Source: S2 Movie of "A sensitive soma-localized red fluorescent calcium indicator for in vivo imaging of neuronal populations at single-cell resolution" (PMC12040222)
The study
The authors build a red fluorescent calcium sensor, FRCaMPi, and a version tethered to ribosomes so that it stays in neuronal cell bodies, SomaFRCaMPi. They test them in cultured cells, zebrafish larvae and mice.

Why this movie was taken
It belongs to the one-photon wide-field work on mouse dorsal cortex, viewed through a polymer cranial window. In that work, C57BL/6J pups were injected with AAVs carrying both sensors under the Syn promoter and imaged as adults. Here a seizure was induced with KA (presumably kainic acid); its dose and timing, and whether the mouse was awake, are not given. Left panel: gGRAB5-HT3.0, a green serotonin sensor (470 nm excitation), also used to show the blood vessels as landmarks. Right panel: SomaFRCaMPi, brighter when calcium rises (565 nm). Both panels are pseudocoloured, each with its own intensity bar. Field 3.74 × 3.74 mm, acquired at 20 Hz, labelled 5x speed, no printed clock. Scale bar 500 µm.

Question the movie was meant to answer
How do the two signals behave across the cortical surface over time during the seizure?

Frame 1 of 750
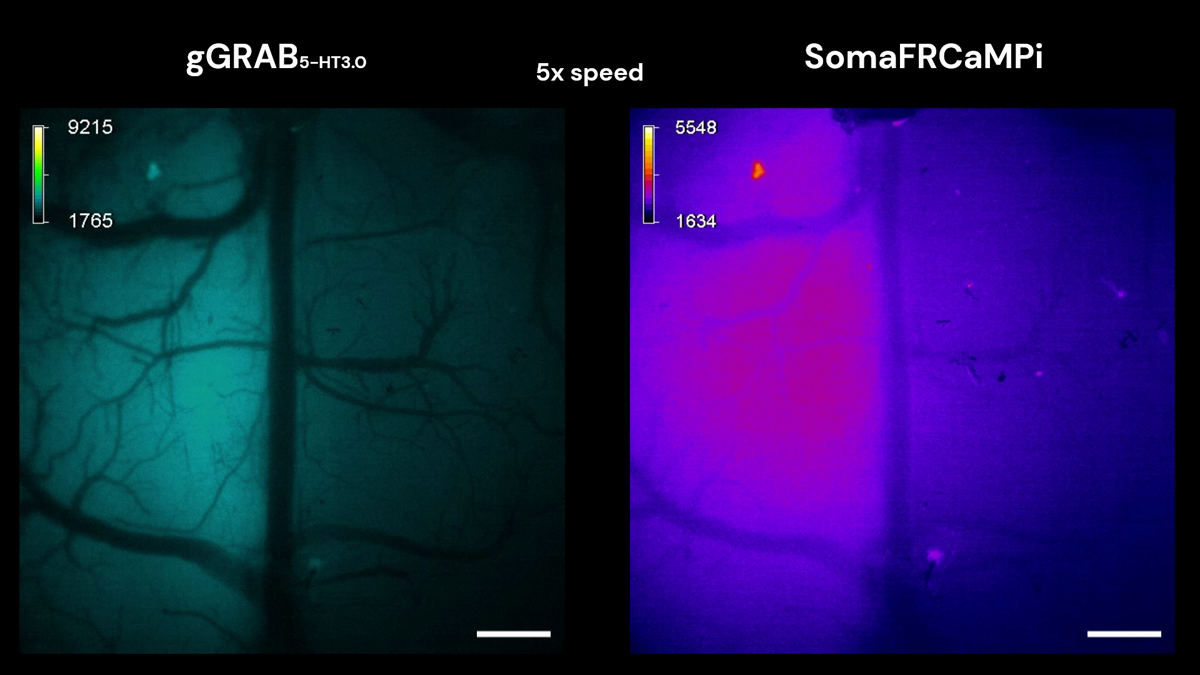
The movie looks down on both hemispheres of mouse dorsal cortex, separated by the superior sagittal sinus, with large surface veins draining into it. Beneath these vessels, excitatory neurons drive one another through recurrent synapses, while inhibitory interneurons normally stop that activity from spreading. Axons from the brainstem raphe nuclei supply serotonin diffusely. Kainic acid, the presumed convulsant, activates kainate and AMPA receptors, depolarizing neurons and pushing the network toward synchronous firing. SomaFRCaMPi reports the resulting calcium entry, weighted toward neuronal cell bodies, and gGRAB5-HT3.0 reports extracellular serotonin at neuronal membranes. At this scale each signal is pooled over many cells. The experiment asks where and when calcium surges, and whether serotonin release accompanies or follows it.

For now the cortex shows no sharp-edged focus or wavefront: both sensors sit in the lower part of their ranges, with smooth gradients. One hemisphere is brighter in both channels, most simply because the AAVs gave stronger expression there, though uneven illumination or higher activity could contribute. Blood, whose hemoglobin absorbs light, outlines fine vessels more crisply in the serotonin channel. The small, very bright spot visible in both channels is probably not local activity. One frame cannot establish whether the seizure has already begun.

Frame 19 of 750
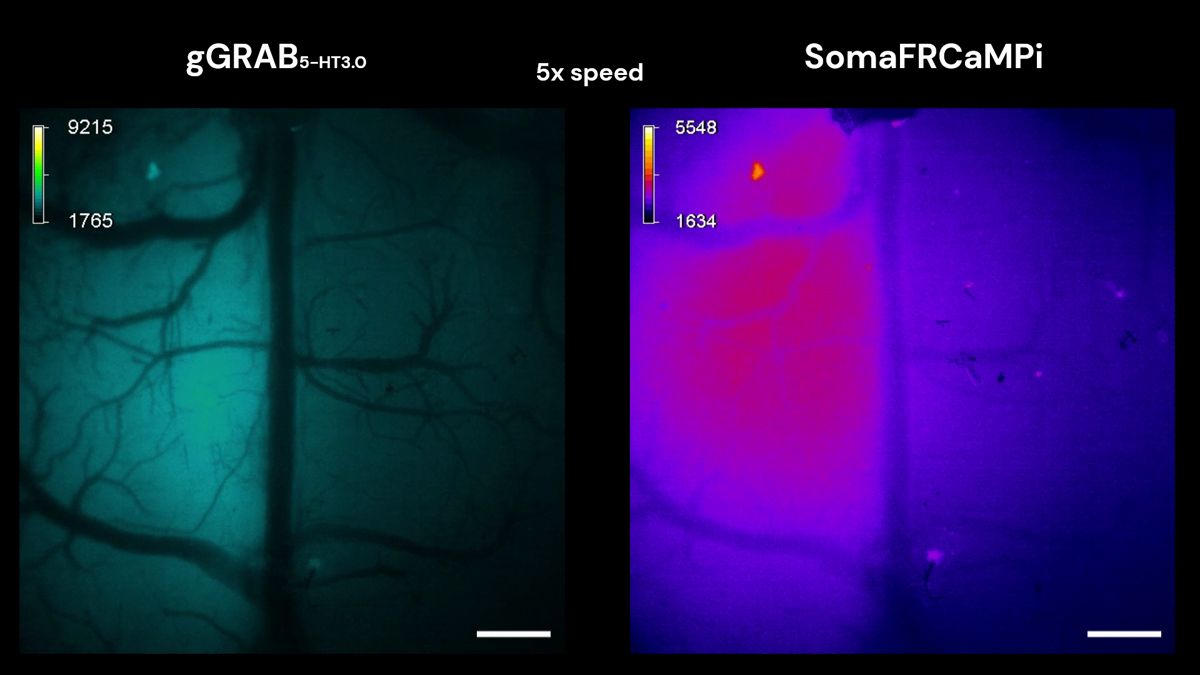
Neuronal populations in the more strongly labelled hemisphere are firing together in brief bouts. SomaFRCaMPi brightens by frame 13, falls back by frame 16, then rises higher by frame 19. The rise is broad, strongest around the branching vein and also present in the cortex beyond the large vein that vessel drains toward. Both sides of the large vein brighten at about the same time, so no advancing front is resolved. Recurrent excitation probably recruits many cells nearly together, and inhibition and calcium clearance then let the signal fall. These could be early epileptiform discharges, but ordinary spontaneous cortical activity can look similar at this modest size.

The opposite hemisphere brightens only slightly at frame 19; weaker expression could hide a comparable response there. gGRAB5-HT3.0 stays essentially steady, so no serotonin surge is detectable with these bouts. Its stability also argues against movement or a large blood-volume change as the cause of the calcium signal.

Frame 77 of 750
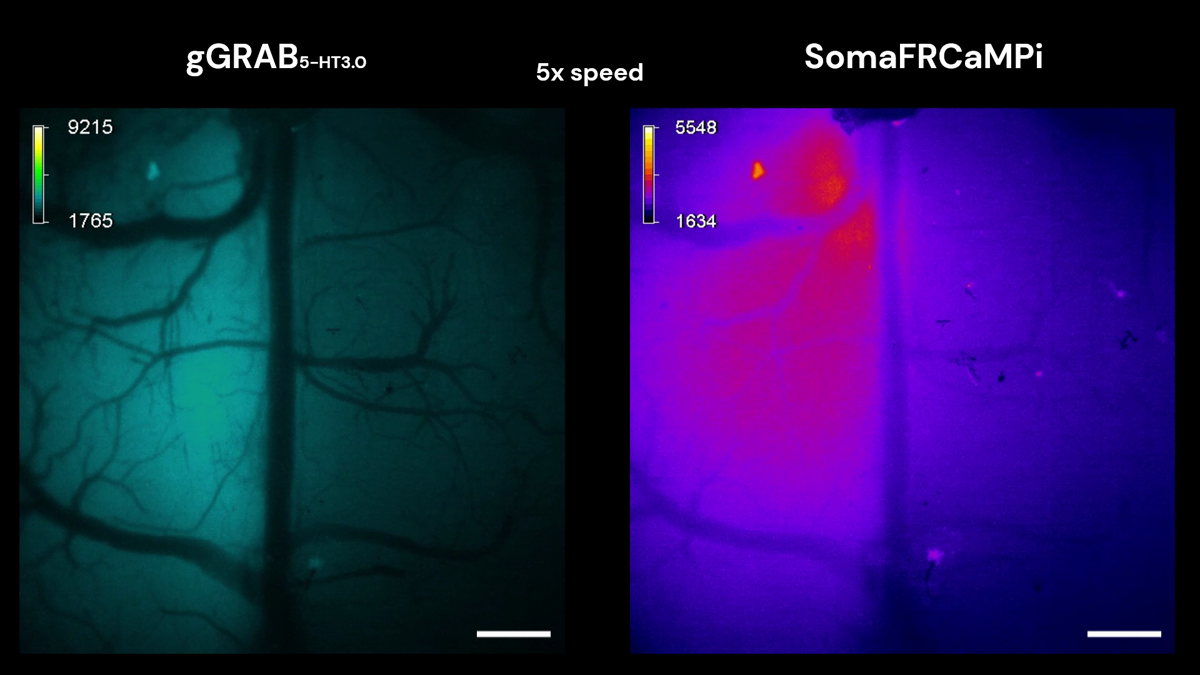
Neurons in medial cortex beside the sagittal sinus are now holding calcium high in a territory that advances, while neurons further lateral keep firing in brief synchronous bouts. SomaFRCaMPi climbs steadily beyond the large vein from about frame 20, first at the edge of the field, so the event may have begun outside it. The rise reaches the vein near frame 70, and by frame 77 the near side brightens too. If the movie plays at 20 to 30 frames per second, this is about 3 to 4 mm per minute. Spreading depolarization, in which neurons lose their ion gradients, typically moves at 3 to 5 mm per minute [PMC6734429], so it is a leading candidate, although slow ictal spread is possible.

The bouts recur at frames 31, 53 and 73, centred between the large vein and the branching vein and shared with cortex beyond the large vein. Each fades within a few frames, as expected of recurrent excitation cut short by inhibition.

Across the sinus, the facing medial cortex brightens faintly, through callosal drive or scattered light. Beyond the large vein gGRAB5-HT3.0 also rises weakly, about 18 frames after calcium, so serotonin may already follow the slow event. It does not follow the bouts.

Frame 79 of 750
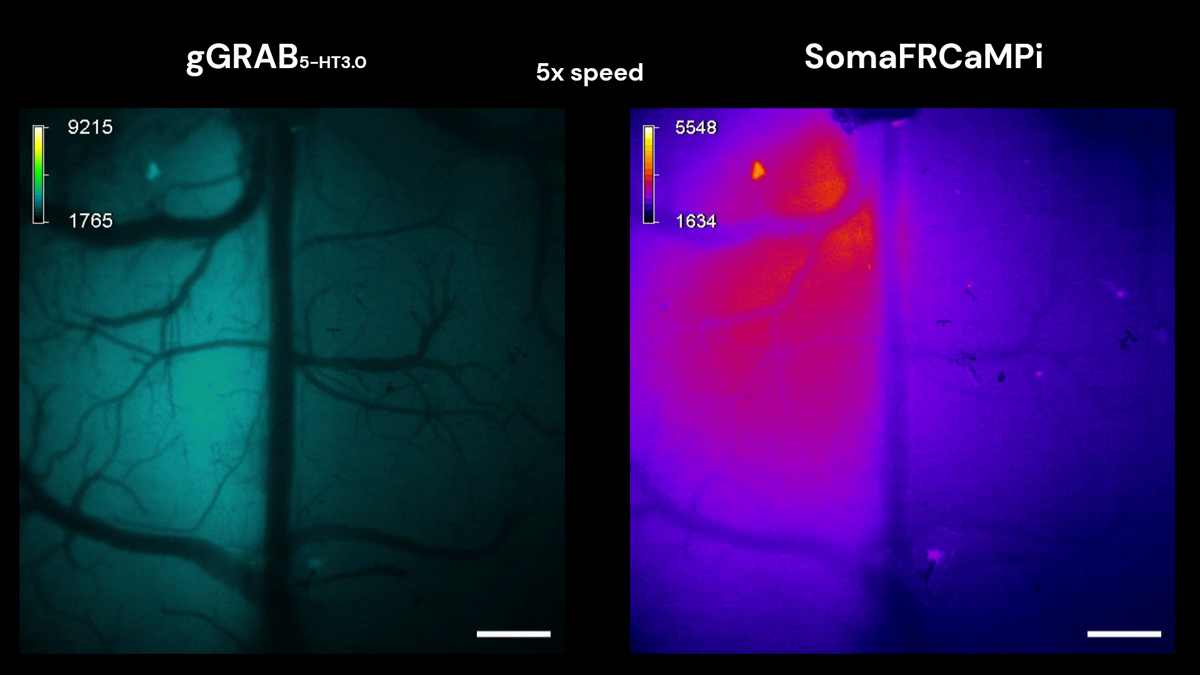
Neurons in the lateral patch fire together again, in one more of the brief bouts seen at frames 19, 31, 53 and 73. Between frames 77 and 79 SomaFRCaMPi rises most strongly between the branching vein and the large vein, and also in the cortex beyond the large vein. The rise covers the whole patch at once, as fast synaptic drive through local excitatory connections would produce. Because the same territory has already taken part repeatedly, this is not the slow event recruiting new tissue.

The patch lies lateral to the medial territory, which also brightens a little on both sides of the large vein. No front crosses from one to the other. Cortex therefore shows two patterns side by side: a slow, sustained rise beside the sinus and a synchronous, rapidly reset discharge lateral to it. Spreading depolarization could underlie the first but is far too slow for the second.

The facing cortex across the sinus brightens only slightly. gGRAB5-HT3.0 shows no step over these two frames, so this bout brings no detectable serotonin release.

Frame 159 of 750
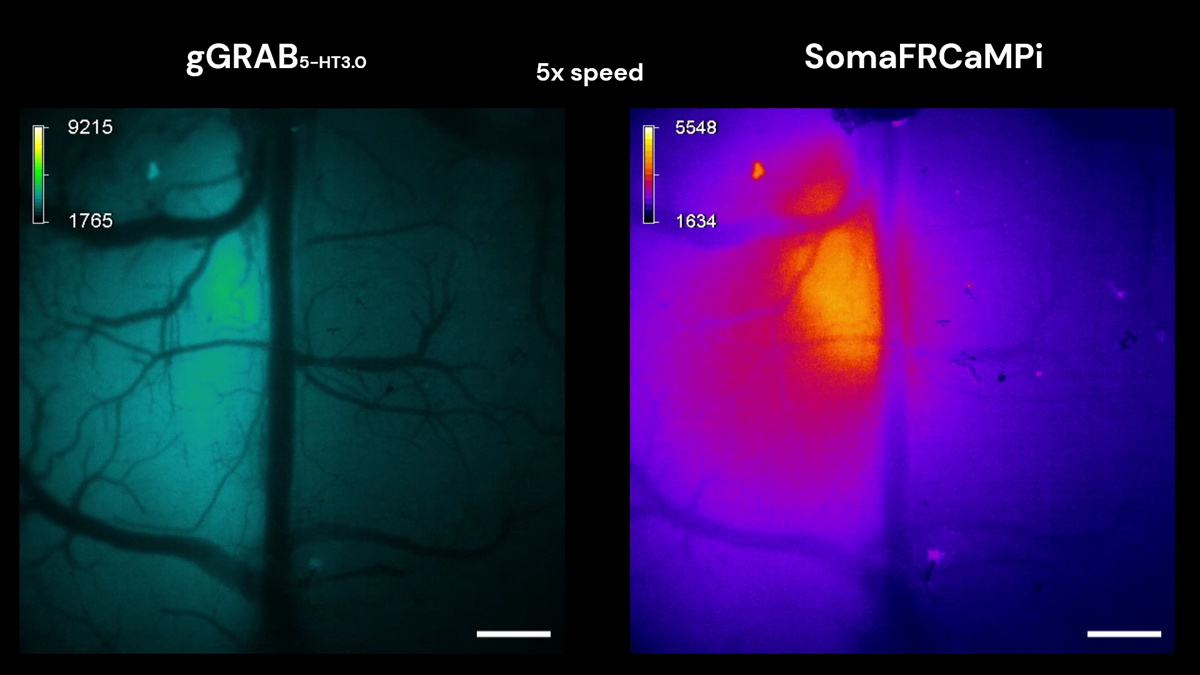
Neurons along the sagittal sinus are now being recruited contiguously, while the lateral patch fades by frame 92 and fires again briefly at frame 137. From the near side of the large vein, high SomaFRCaMPi signal expands along the midline, passing the next transverse vessel by frame 146, and spreads less laterally. The tissue behind stays bright, and the far side of the vein begins to dim.

The edge advances roughly 0.8 mm. On the assumed playback the 80 frames span about 13 to 20 seconds, giving 2 to 3.5 mm per minute, which favours spreading depolarization, though slow ictal spread remains possible.

The gGRAB5-HT3.0 rise that began beyond the large vein now follows the wave past it, becoming obvious by frames 146 to 159 where the sensor signal is stronger. Its edge trails calcium by about 0.2 to 0.3 mm, or 18 to 26 frames. Depolarized serotonergic terminals probably release transmitter; the lag argues against simple crosstalk, but reduced blood absorption could contribute. The facing cortex's faint strip mirrors the wave, so scattered light or callosal drive both remain possible.

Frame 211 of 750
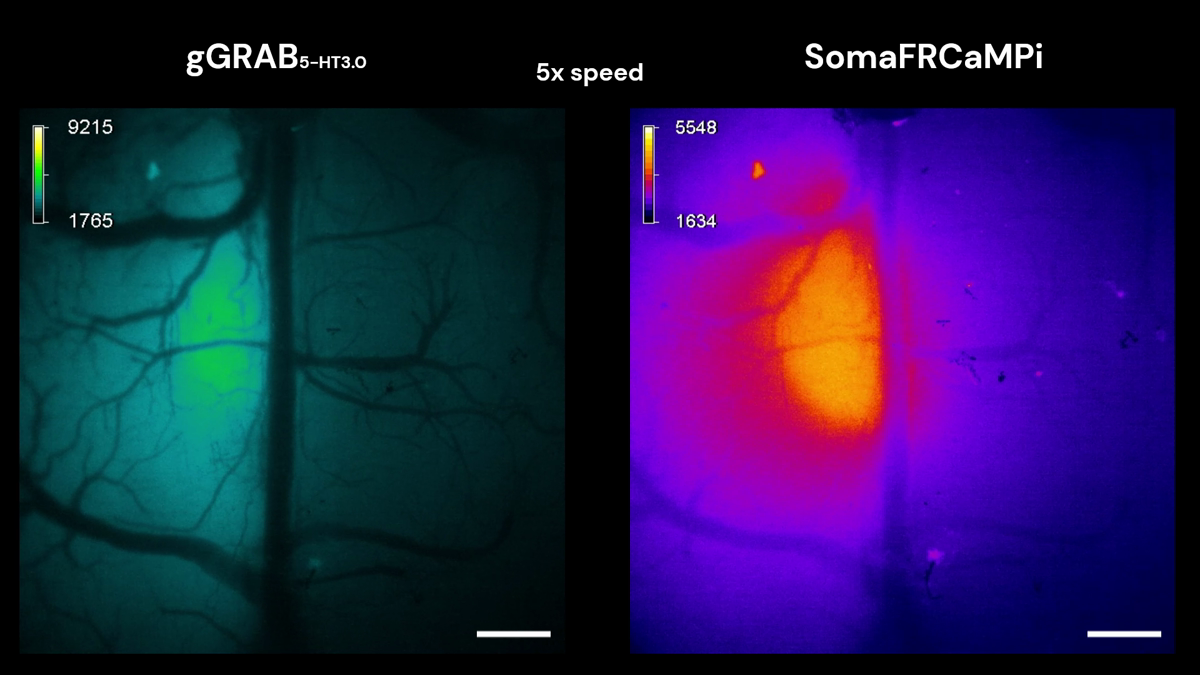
Neurons in medial cortex are still being recruited as a compact, advancing territory. The caudorostral direction is not known, but the SomaFRCaMPi edge moves about 0.4 mm further along the sinus, away from the large vein, and about 0.2 to 0.3 mm laterally. On the same assumed timing this is again roughly 2 to 3 mm per minute. The steady pace and smooth, curved front strengthen the case for spreading depolarization, in which released potassium and glutamate depolarize neighbouring neurons, though calcium imaging alone cannot exclude slow ictal spread.

Calcium falls further across the large vein, so neurons there are probably recovering first, while most of the territory behind the front stays high.

gGRAB5-HT3.0 brightens and expands past the transverse vessel, its edge trailing the calcium front by roughly 0.3 mm. This repeated order suggests local release from serotonergic terminals as the depolarization passes, although haemodynamic effects could contribute. Neither strong signal crosses the sinus, as expected if spread requires continuous grey matter.

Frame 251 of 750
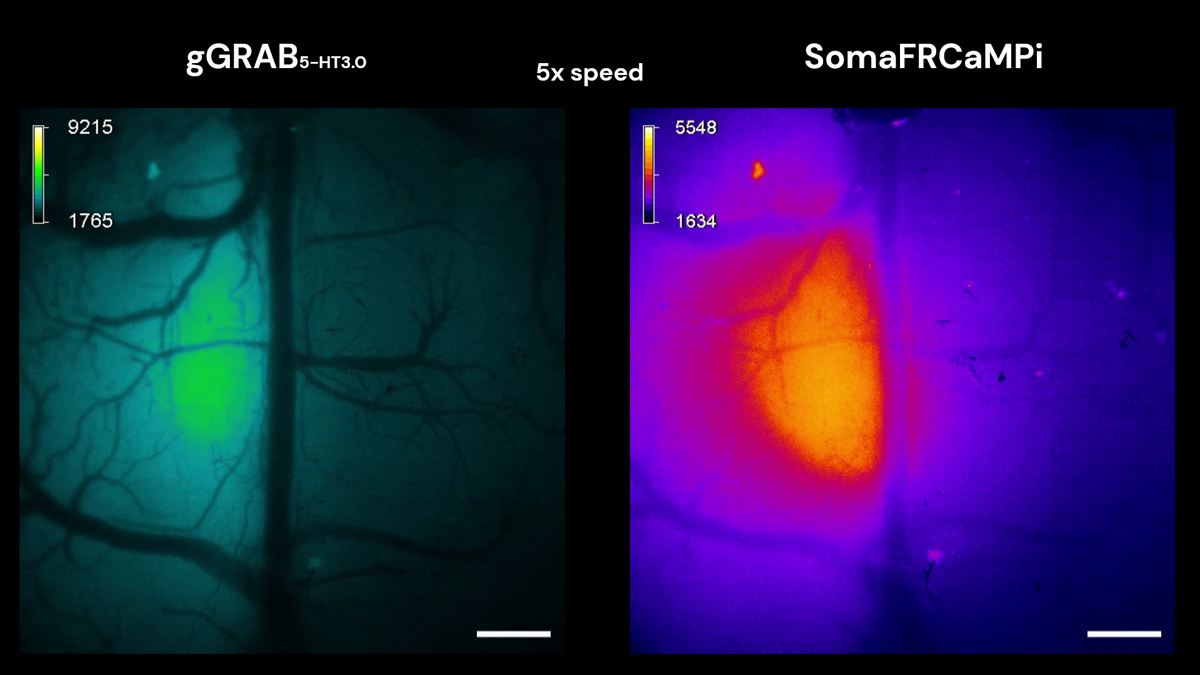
Neurons along the sinus keep joining the depolarized territory while those recruited earliest begin to recover, so the event now looks more like a travelling wave than a growing focus. The SomaFRCaMPi front moves another 0.3 to 0.4 mm away from the large vein and about 0.2 mm laterally, again roughly 2 to 3 mm per minute on the assumed timing. Behind it, calcium declines near the large vein and continues falling beyond it, leaving the highest signal closer to the front. Ion pumps are probably restoring gradients in the order cells were recruited, which fits spreading depolarization, though slow ictal spread is not excluded.

The gGRAB5-HT3.0 edge advances by a similar distance, still about 0.2 to 0.3 mm behind. Its signal weakens slightly at the oldest end, suggesting serotonin reuptake, although changing blood absorption could contribute. Across the sinus, the faint calcium strip shifts with the territory, which both scattered light and callosal drive predict.

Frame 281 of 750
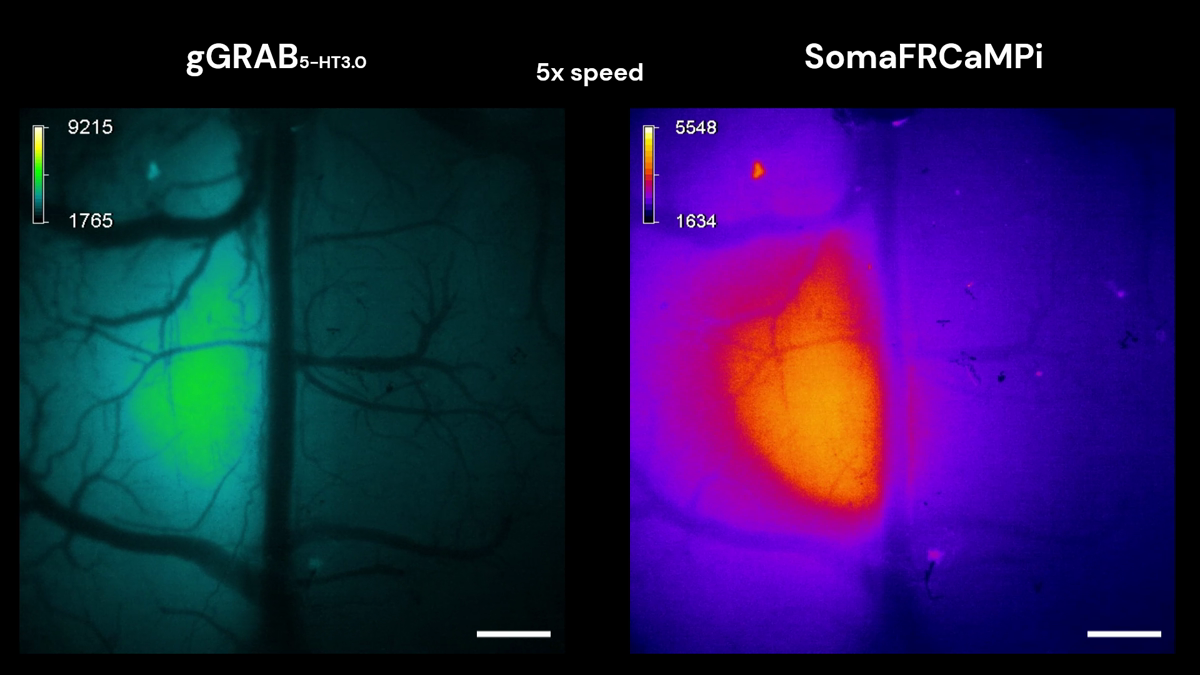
Neurons at the leading and lateral edges are still being drawn in while those nearest the large vein recover, so the wave is moving on rather than just enlarging. The SomaFRCaMPi front advances about 0.25 mm along the sinus and a similar distance laterally, past the branching vessels. On the same assumed timing this is roughly 2 to 3 mm per minute, a steadiness that fits self-propagating spreading depolarization. Calcium keeps falling in the oldest tip and beyond the large vein.

The lateral patch between that vein and the branching vein still has not been entered by the strong front. Its neurons instead keep firing brief bouts, including at frames 261 and 275. In other seizure models, many spreading depolarizations fail to penetrate the seizure core [PMC8044138], so continuing discharge may make this patch resistant, though anatomy or the wave's path could also spare it.

gGRAB5-HT3.0 expands about 0.25 to 0.3 mm both along the sinus and laterally, still inside the calcium territory, and fades further at its oldest end. Extracellular serotonin therefore probably rises and starts to clear in the same order as recruitment, with haemodynamic effects still possible.

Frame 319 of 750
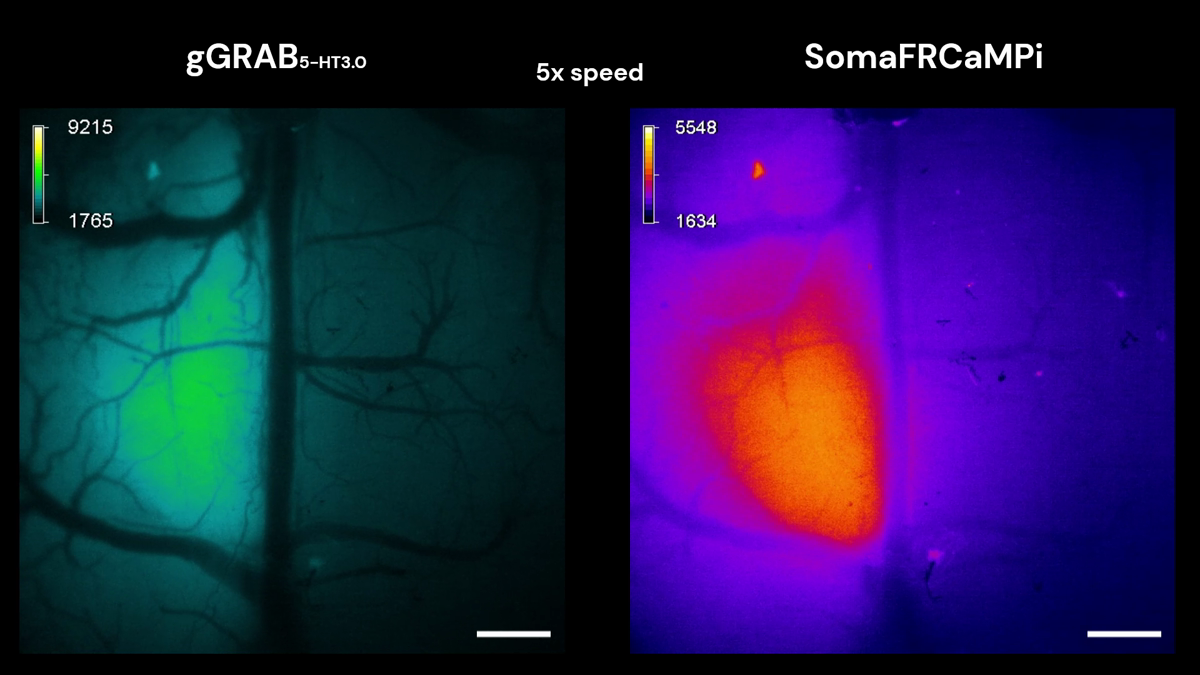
Neurons at the front are still being recruited along the sinus and laterally while recovery spreads behind them, so the active territory is shifting. The SomaFRCaMPi front advances about 0.35 mm to reach the next large vein and also bows further outward. On the assumed timing this is still 2 to 3 mm per minute, with no slowing yet. Calcium falls most between the first large vein and the transverse vessel, and the centre dims slightly; pumps and extrusion are probably restoring ion gradients from the oldest tissue forward. The facing strip dims too, which fits scattered light or weaker callosal drive.

From about frame 285 to 297 the brain shifts by roughly 20 µm and returns, probably because the animal moved. The lateral patch and the cortex beyond the first large vein hold raised calcium during the shift. gGRAB5-HT3.0 also rises briefly in both hemispheres and most strongly over the sinus, which contains no neurons. Movement or changed blood absorption could therefore explain this brief rise, although a widespread serotonin pulse is not excluded.

The lasting gGRAB5-HT3.0 edge still trails calcium by 0.15 to 0.2 mm, advancing along the sinus and laterally, while its older end fades.

